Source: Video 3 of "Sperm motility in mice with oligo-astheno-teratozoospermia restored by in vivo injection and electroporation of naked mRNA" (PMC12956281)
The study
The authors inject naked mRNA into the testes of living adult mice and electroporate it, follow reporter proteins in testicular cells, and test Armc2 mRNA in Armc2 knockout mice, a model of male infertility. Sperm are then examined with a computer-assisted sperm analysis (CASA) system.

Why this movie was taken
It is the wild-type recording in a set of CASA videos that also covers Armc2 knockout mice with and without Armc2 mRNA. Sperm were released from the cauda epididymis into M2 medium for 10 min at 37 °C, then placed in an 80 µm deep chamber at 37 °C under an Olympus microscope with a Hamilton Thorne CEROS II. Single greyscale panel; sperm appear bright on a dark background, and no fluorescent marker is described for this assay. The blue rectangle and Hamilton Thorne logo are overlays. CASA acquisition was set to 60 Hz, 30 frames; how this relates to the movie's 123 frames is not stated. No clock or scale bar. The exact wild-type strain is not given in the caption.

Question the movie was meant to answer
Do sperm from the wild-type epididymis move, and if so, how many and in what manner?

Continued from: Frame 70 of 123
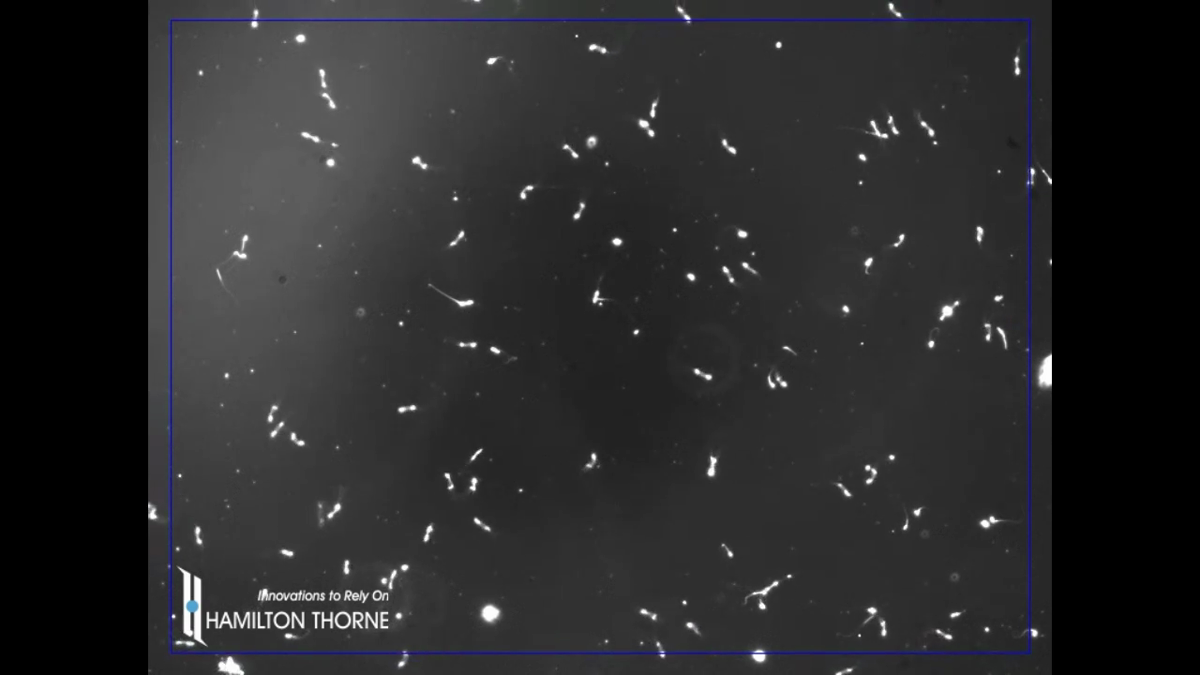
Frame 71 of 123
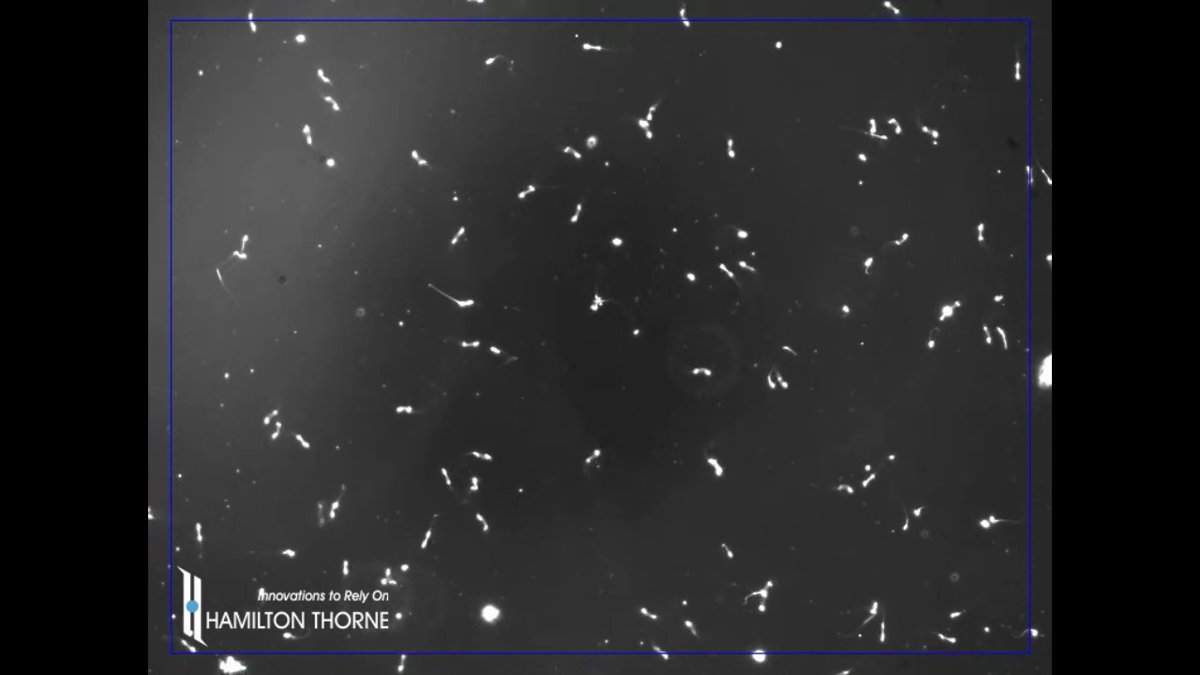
The motile sperm mainly flex and swing within this single step, while their overall positions barely shift, so their axonemes are again caught partway through a beat. The dumbbell cell in the faint ring goes from straight to arched, with its bright spots little displaced. The bend therefore runs through the midpiece itself, as expected if dyneins on one side of the axoneme currently dominate. Lower left of centre, one cell swings from rising diagonally to nearly level as a neighbour below it bends. Toward the upper left, another turns from a shallow slant to nearly upright.

At mid-field, the swimmer overlapping the still sperm folds from an upright shape into a compact one, while the faint sideways tail beside it remains. Its flagellum is still beating, so contact, if there is any, has not stopped it; adhesion and a crossing in depth both remain possible.

The straight shaft with its head and the hooked tail beside the round body do not change, further supporting immotility.

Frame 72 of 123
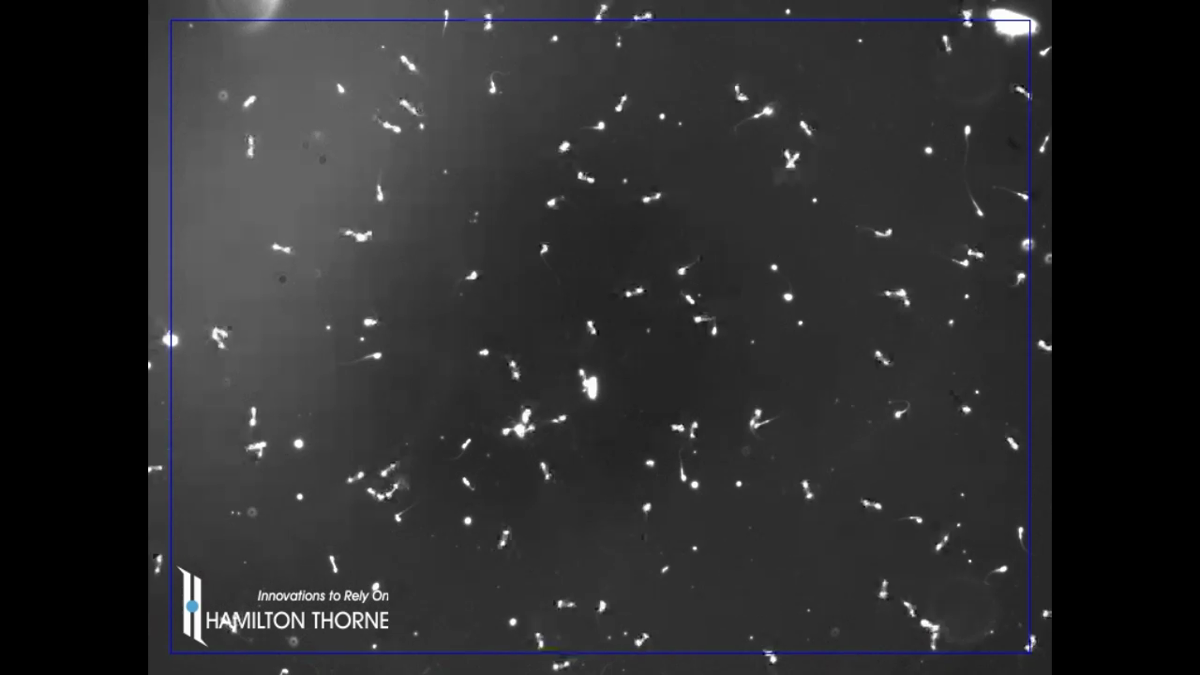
The recording has moved to a fifth field of wild-type sperm, so this step carries no information about swimming. The straight shaft with its head and the hooked tail beside the round body vanish along with the swimmers, while a dark speck in the optics stays put. Whether the swimmer at mid-field had stuck to the still sperm therefore remains unresolved.

This population again consists mostly of single, randomly oriented sperm, many with the dumbbell form that probably reflects a droplet on the midpiece.

Several cells offer new tests. Below mid-field, a few sperm converge on a bright centre, perhaps adhering by their heads; another lies against a large bright body just above them. Toward the upper right, a long, gently curved filament joins two bright spots; it is nearly twice as long as a fully outlined single sperm, so it is probably two sperm lying tail to tail with a head at each end. A hooked tail right of centre could be stiff or mid-beat. Persistence would favour adhesion or immotility; separation or reshaping would favour crossings and active beating.

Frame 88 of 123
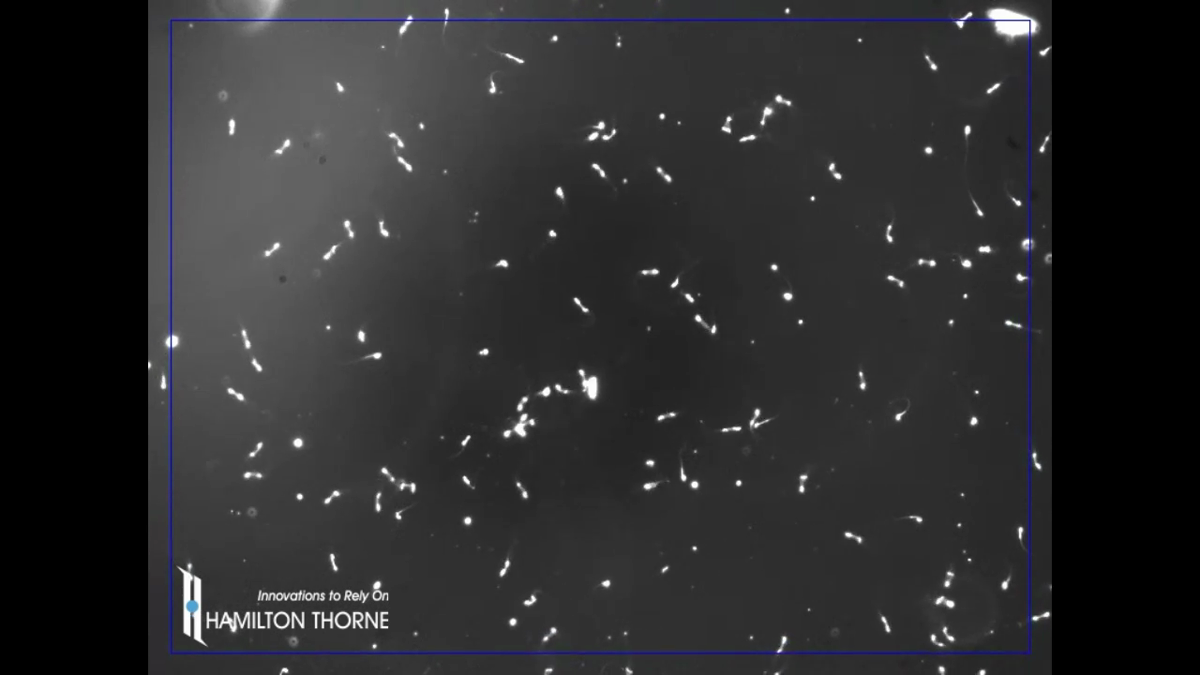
About two thirds of the sperm in this fifth field swim, and their axonemes again produce either travel or turning. Two neighbouring dumbbell cells above mid-field turn in opposite senses: the left one rotates counterclockwise by roughly 150° almost in place, while the right one follows a tight clockwise loop of over 200°, ending about half a sperm length from its start. A strongly asymmetric beat in oppositely facing cells would explain this, although drag from surface contact could add to it. The X-shaped pair toward the upper right separates, and its members swim off in opposite directions, so they were crossing.

Among the test cells, the two sperm of the long curved filament, the hooked tail right of centre and the sperm against the large bright body stay put, which favours immotile flagella, and adhesion for the last. The converging group keeps its core, probably adhering sperm, while one cell appears to leave and another swims in. Farther right, a swimmer reaches a stationary fork-tailed sperm without displacing it.

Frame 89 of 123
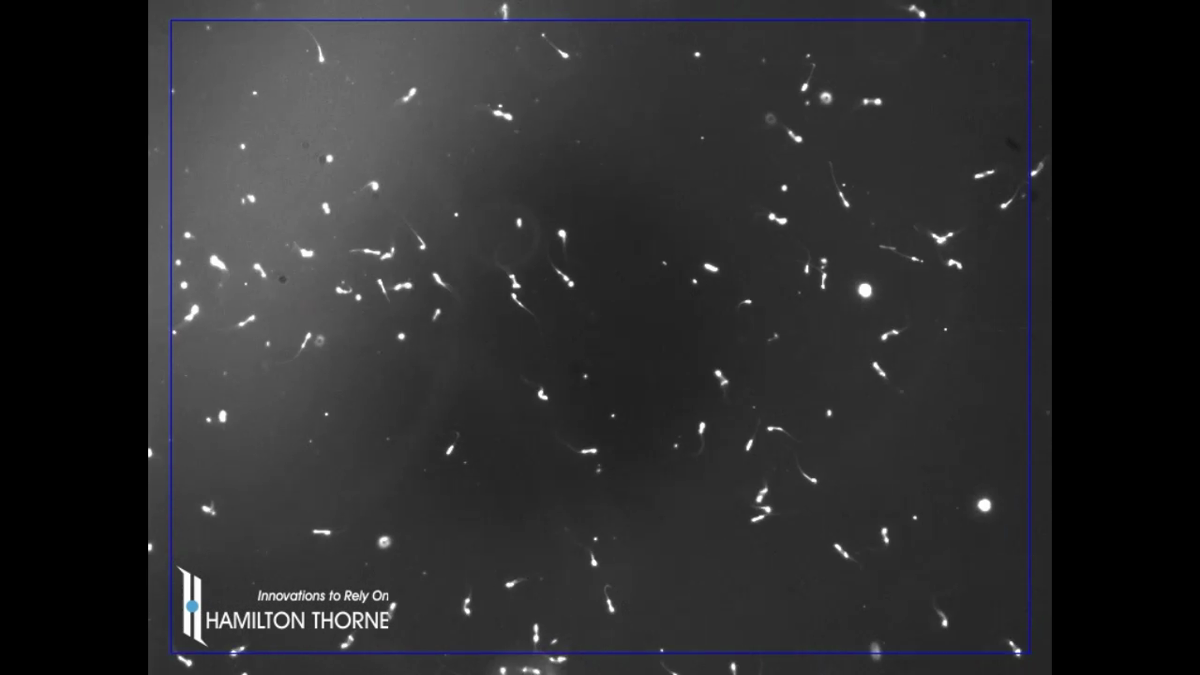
The recording has moved to a sixth field of wild-type sperm, so this step says nothing about swimming. The converging group and the long curved filament vanish along with the swimmers, while the dark specks in the optics stay put.

Sperm are somewhat sparser here, with a loose gathering left of centre, and more of them show a tail beyond the bright proximal part, either because more flagella lie near focus or because more are held still. In several dumbbell cells, including one beside the small ring at the left, the thin tail continues past the second bright spot, which sits roughly a quarter of the visible length behind the head. The mouse midpiece ends at about that point (PMC4277342), and droplets on mouse epididymal sperm lie most often at the midpiece–principal piece junction (PMC3796460). This supports a droplet retained at the end of the midpiece over a second cell or a free end.

New tests of axoneme function are the straight-tailed cell toward the upper right, the arched filament joining two bright spots right of centre, and the V-shaped pair near the right side. Persistence would favour stiff flagella or adhesion; reshaping or separation would favour beating or crossing.

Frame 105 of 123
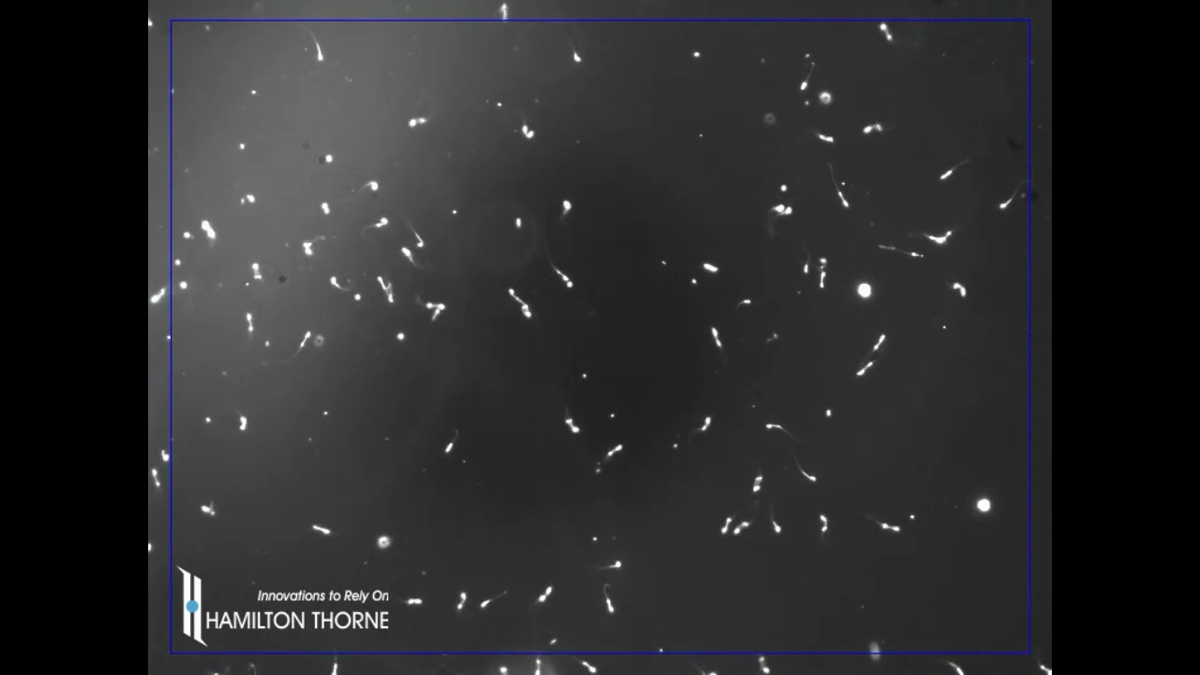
Just over half of the sperm in this sixth field swim, and meetings between cells are mostly brief. Left of centre, an overlapping pair separates; one member moves away while the other reaches a still, straight sperm and remains overlapping it, without displacing it. Two swimmers toward the right cross into an X and end nearly in line, still close, so a brief attachment remains possible. The lower-right group spreads out, showing that it was mostly not adhesion.

A dumbbell cell toward the upper left swims a tight clockwise loop of about 200°, ending little more than half a sperm length from its start, again fitting an asymmetric beat, with or without surface drag.

The straight-tailed upper-right cell, the arched filament and the V-shaped pair largely hold position and shape, favouring stiff flagella or adhesion. The long-tailed cell beside the small left ring also stays still. Such immotility, found in about a third of the sperm here, probably contributes to this field's visible tails, since a thin tail held still records more clearly than a beating one.

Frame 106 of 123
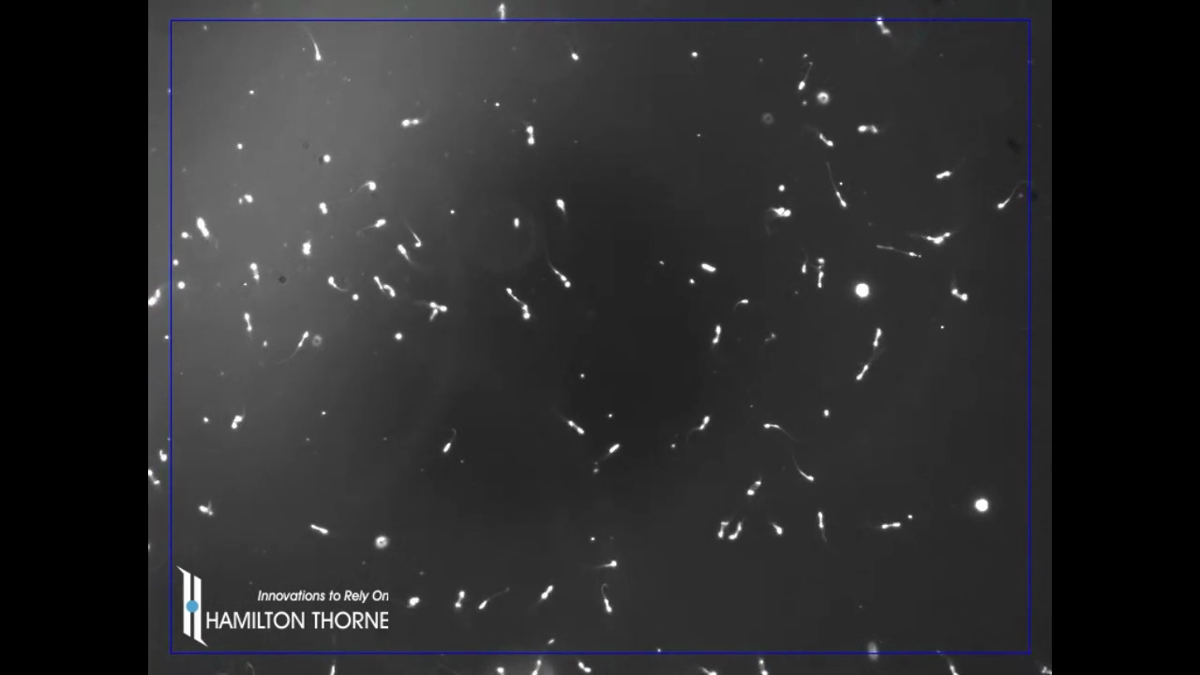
The motile sperm are again caught partway through their beats, with bends changing much more than positions once the slight shift shared by the round bodies is discounted. Toward the right, a strongly hooked dumbbell cell opens into a shallow angle, while one in the lower-right group uncurls until its tail trails behind it. Neighbours there bend or steepen instead, again fitting axonemes that each run at their own phase. Right of centre, another dumbbell cell pivots clockwise by roughly 30° almost in place.

The two nearly in-line swimmers both turn steeper and the gap between them widens, with faint tail between, so firm body-to-body attachment looks less likely, though their tails may touch.

A straight-tailed cell above the V-shaped pair swings to a flatter angle and its tail fades. A clear straight tail in one frame therefore does not prove stiffness; the long-tailed cell farther left, whose whole outline is unchanged, remains the better case for it. The arched filament and V-shaped pair also hold.

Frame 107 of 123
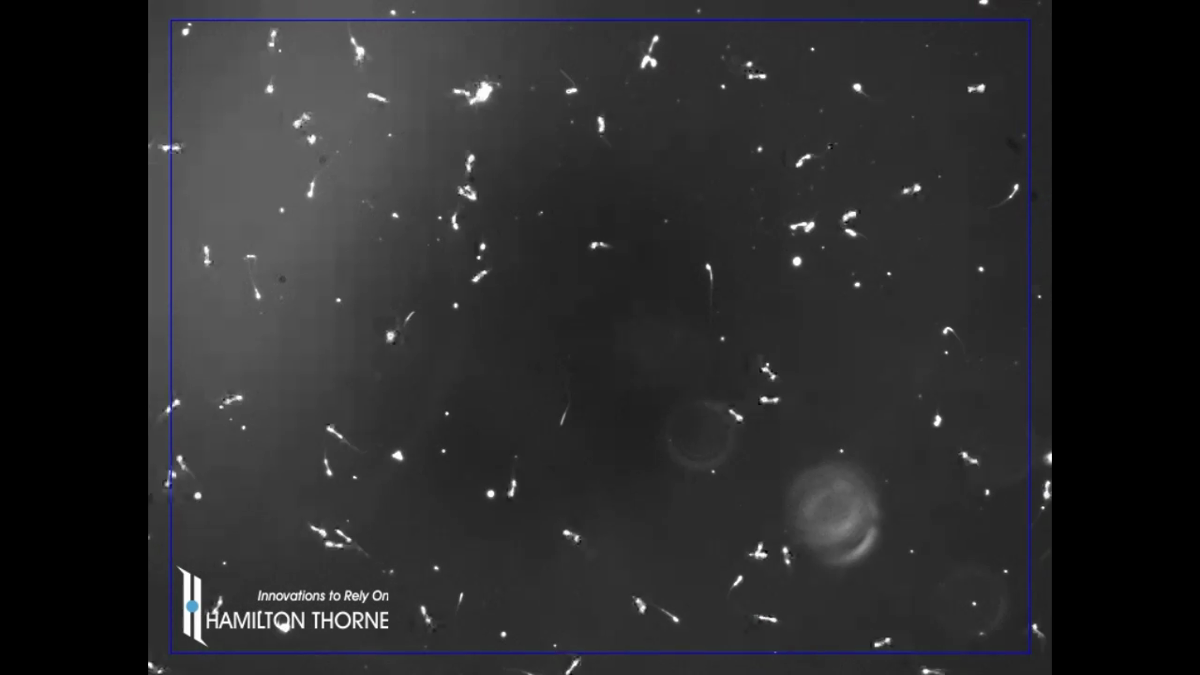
The recording has moved to a seventh field of wild-type sperm, so this step carries no information about swimming. The arched filament, the V-shaped pair and the long-tailed still cell vanish along with the swimmers, while dark specks in the optics stay put. Whether the two in-line swimmers were joined by their tails therefore remains unresolved.

The sperm are again mostly single and randomly oriented, and the dumbbell form recurs, so the probable droplet-bearing midpiece is common in every field sampled.

A bright, compact clump toward the top left of centre may be sperm adhering to one another or to another cell, and a column of sperm below it could be attached or merely crossing. Toward the right, one sperm has a sharply hooked proximal flagellum with a thin tail trailing beyond it, and another nearer mid-field has a long, gently curved tail. Because a visible tail alone does not prove stiffness, only persistence of shape and position would favour immotile axonemes.

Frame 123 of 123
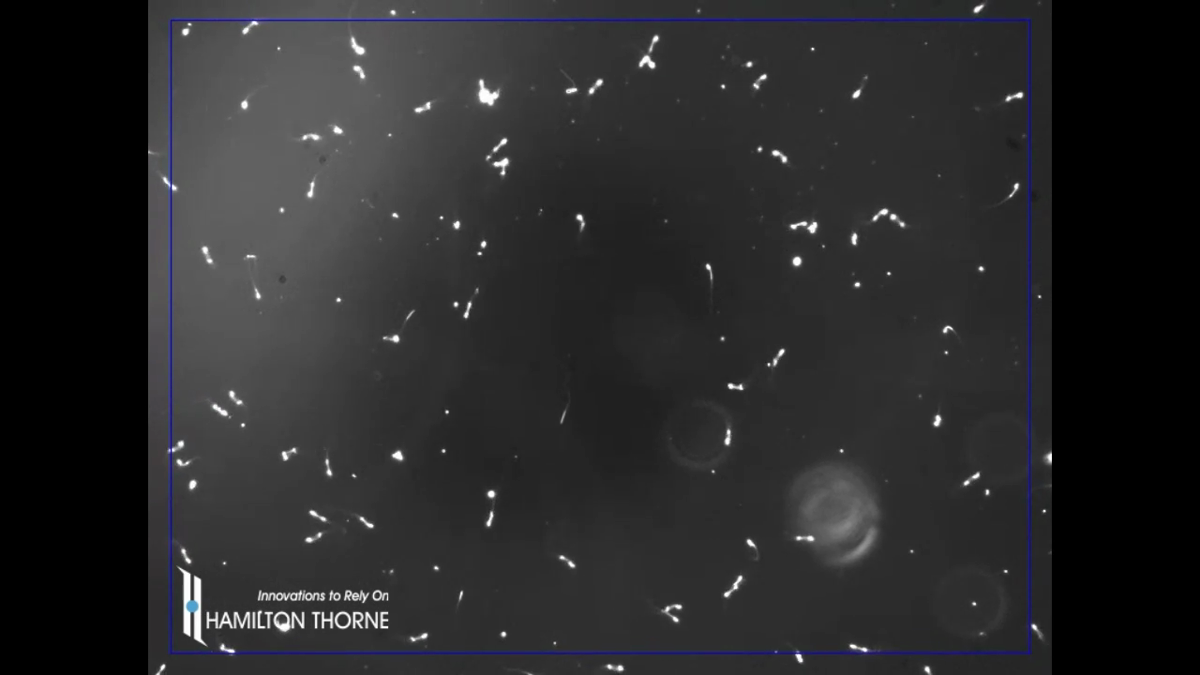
Just over half of the sperm in this seventh and last field swim, so beating axonemes recur in every field sampled. One dumbbell cell, below and to the right of the bright clump, advances by over three times its head-to-droplet spacing while rocking from side to side, ending beside a still sperm. The mid-field cell makes slower headway as it turns clockwise by about 80°, fitting a more asymmetric beat.

One sperm swims out of the clump while the core stays, so probably only some members adhere. The column below breaks up, although two cells end as a close pair. Two sperm near the faint ring pass each other and separate. Lower left of centre, a sperm swims head first up to a fixed round body, curls around its underside and ends pointing away with its tail still toward it; brief contact may have turned it, though an asymmetric beat passing close by could look the same.

The long-tailed cell near mid-field and the hooked cell keep position and proximal shape, favouring immotility. The wild-type reference is therefore a population in which a modest majority swims, with varied paths, alongside a still fraction of about a third.

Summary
Mature sperm swim because dyneins along the axoneme slide microtubule doublets, and known work shows this sliding becomes travelling bends that push the cell forward. Warm medium normally activates this beat after quiet storage in the cauda. The movie samples seven fields of wild-type sperm, with switches at frames 19, 37, 54, 72, 89 and 107. Each lasts 17–18 frames, so each is probably one fixed-length CASA clip; if that is the stated 30 frames at 60 Hz, one step here is about 29 ms, but this is a guess. Within each field (frames 1–18, 19–36, 37–53, 54–71, 72–88, 89–106 and 107–123), more than half of the sperm travel or turn while round bodies and still sperm hold position, so the sperm drive themselves. Single steps (17–18, 35–36, 70–71, 105–106) mainly show flexing and pivoting out of step between neighbours, and longer intervals show net progress, typically about three head-to-second-spot spacings or two thirds of a sperm length. Some sperm rock while advancing; others arc or loop tightly. About a third keep their position and tail shape, probably through stiff flagella or adhesion. Many crowded groups disperse; a few persist.

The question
Yes, wild-type epididymal sperm move. The movie answers this clearly, and partly answers how many and in what manner. Of about 520 sperm-like elongated bodies across the seven fields, roughly 60% move (52–66% per field), 30% stay unchanged and the rest are ambiguous. This is an estimate, since clumps and compact cells are hard to score. By the same measure, no bright body in the companion Armc2 knockout recording moves, so the wild-type motion is not an artefact of the recording. Paths range from progressive rocking (19–35, 107–123) to arcs and tight loops (54–70, 72–88, 89–105). Without a scale bar or a confirmed frame interval, I cannot give speed, beat frequency or CASA class percentages. This movie alone cannot test ARMC2 or the mRNA; that needs the companion recordings.

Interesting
1. Many swimming sperm look like dumbbells, with a second spot on the flagellum and the distal tail continuing beyond it (frame 89). The spacing is nearly constant, about a fifth to a quarter of a sperm length, matching the end of the mouse midpiece (PMC4277342), where epididymal droplets most often sit (PMC3796460). About 80% of moving sperm show two spots, against about 40% of still bodies. It is therefore probably a cytoplasmic droplet that does not prevent swimming, and still cells may more often have lost it; I am fairly sure of the position, less sure of the link, because debris may count among the still bodies. High-resolution phase imaging with a droplet marker would identify the spot, and sorting sperm by droplet would test its effect on motility.

2. Neighbouring sperm turn in opposite senses, one almost in place and one on a tight loop (frames 72–88). This could reflect one asymmetric beat seen from opposite faces, as in mouse sperm that circle clockwise or counterclockwise by head orientation, or tethering, which makes such sperm spin (PMC4354980). The turning is clear, but its cause is uncertain. High-speed imaging of head orientation, near and away from glass, would separate these.

3. Still sperm keep clear tail shapes while swimmers pass without dragging them (frames 37–53, 89–105). They may be dead, stiff or stuck to the glass; I am fairly sure of immobility, not cause. Viability dye, non-stick coating and ATP-reactivated demembranated sperm would distinguish these.

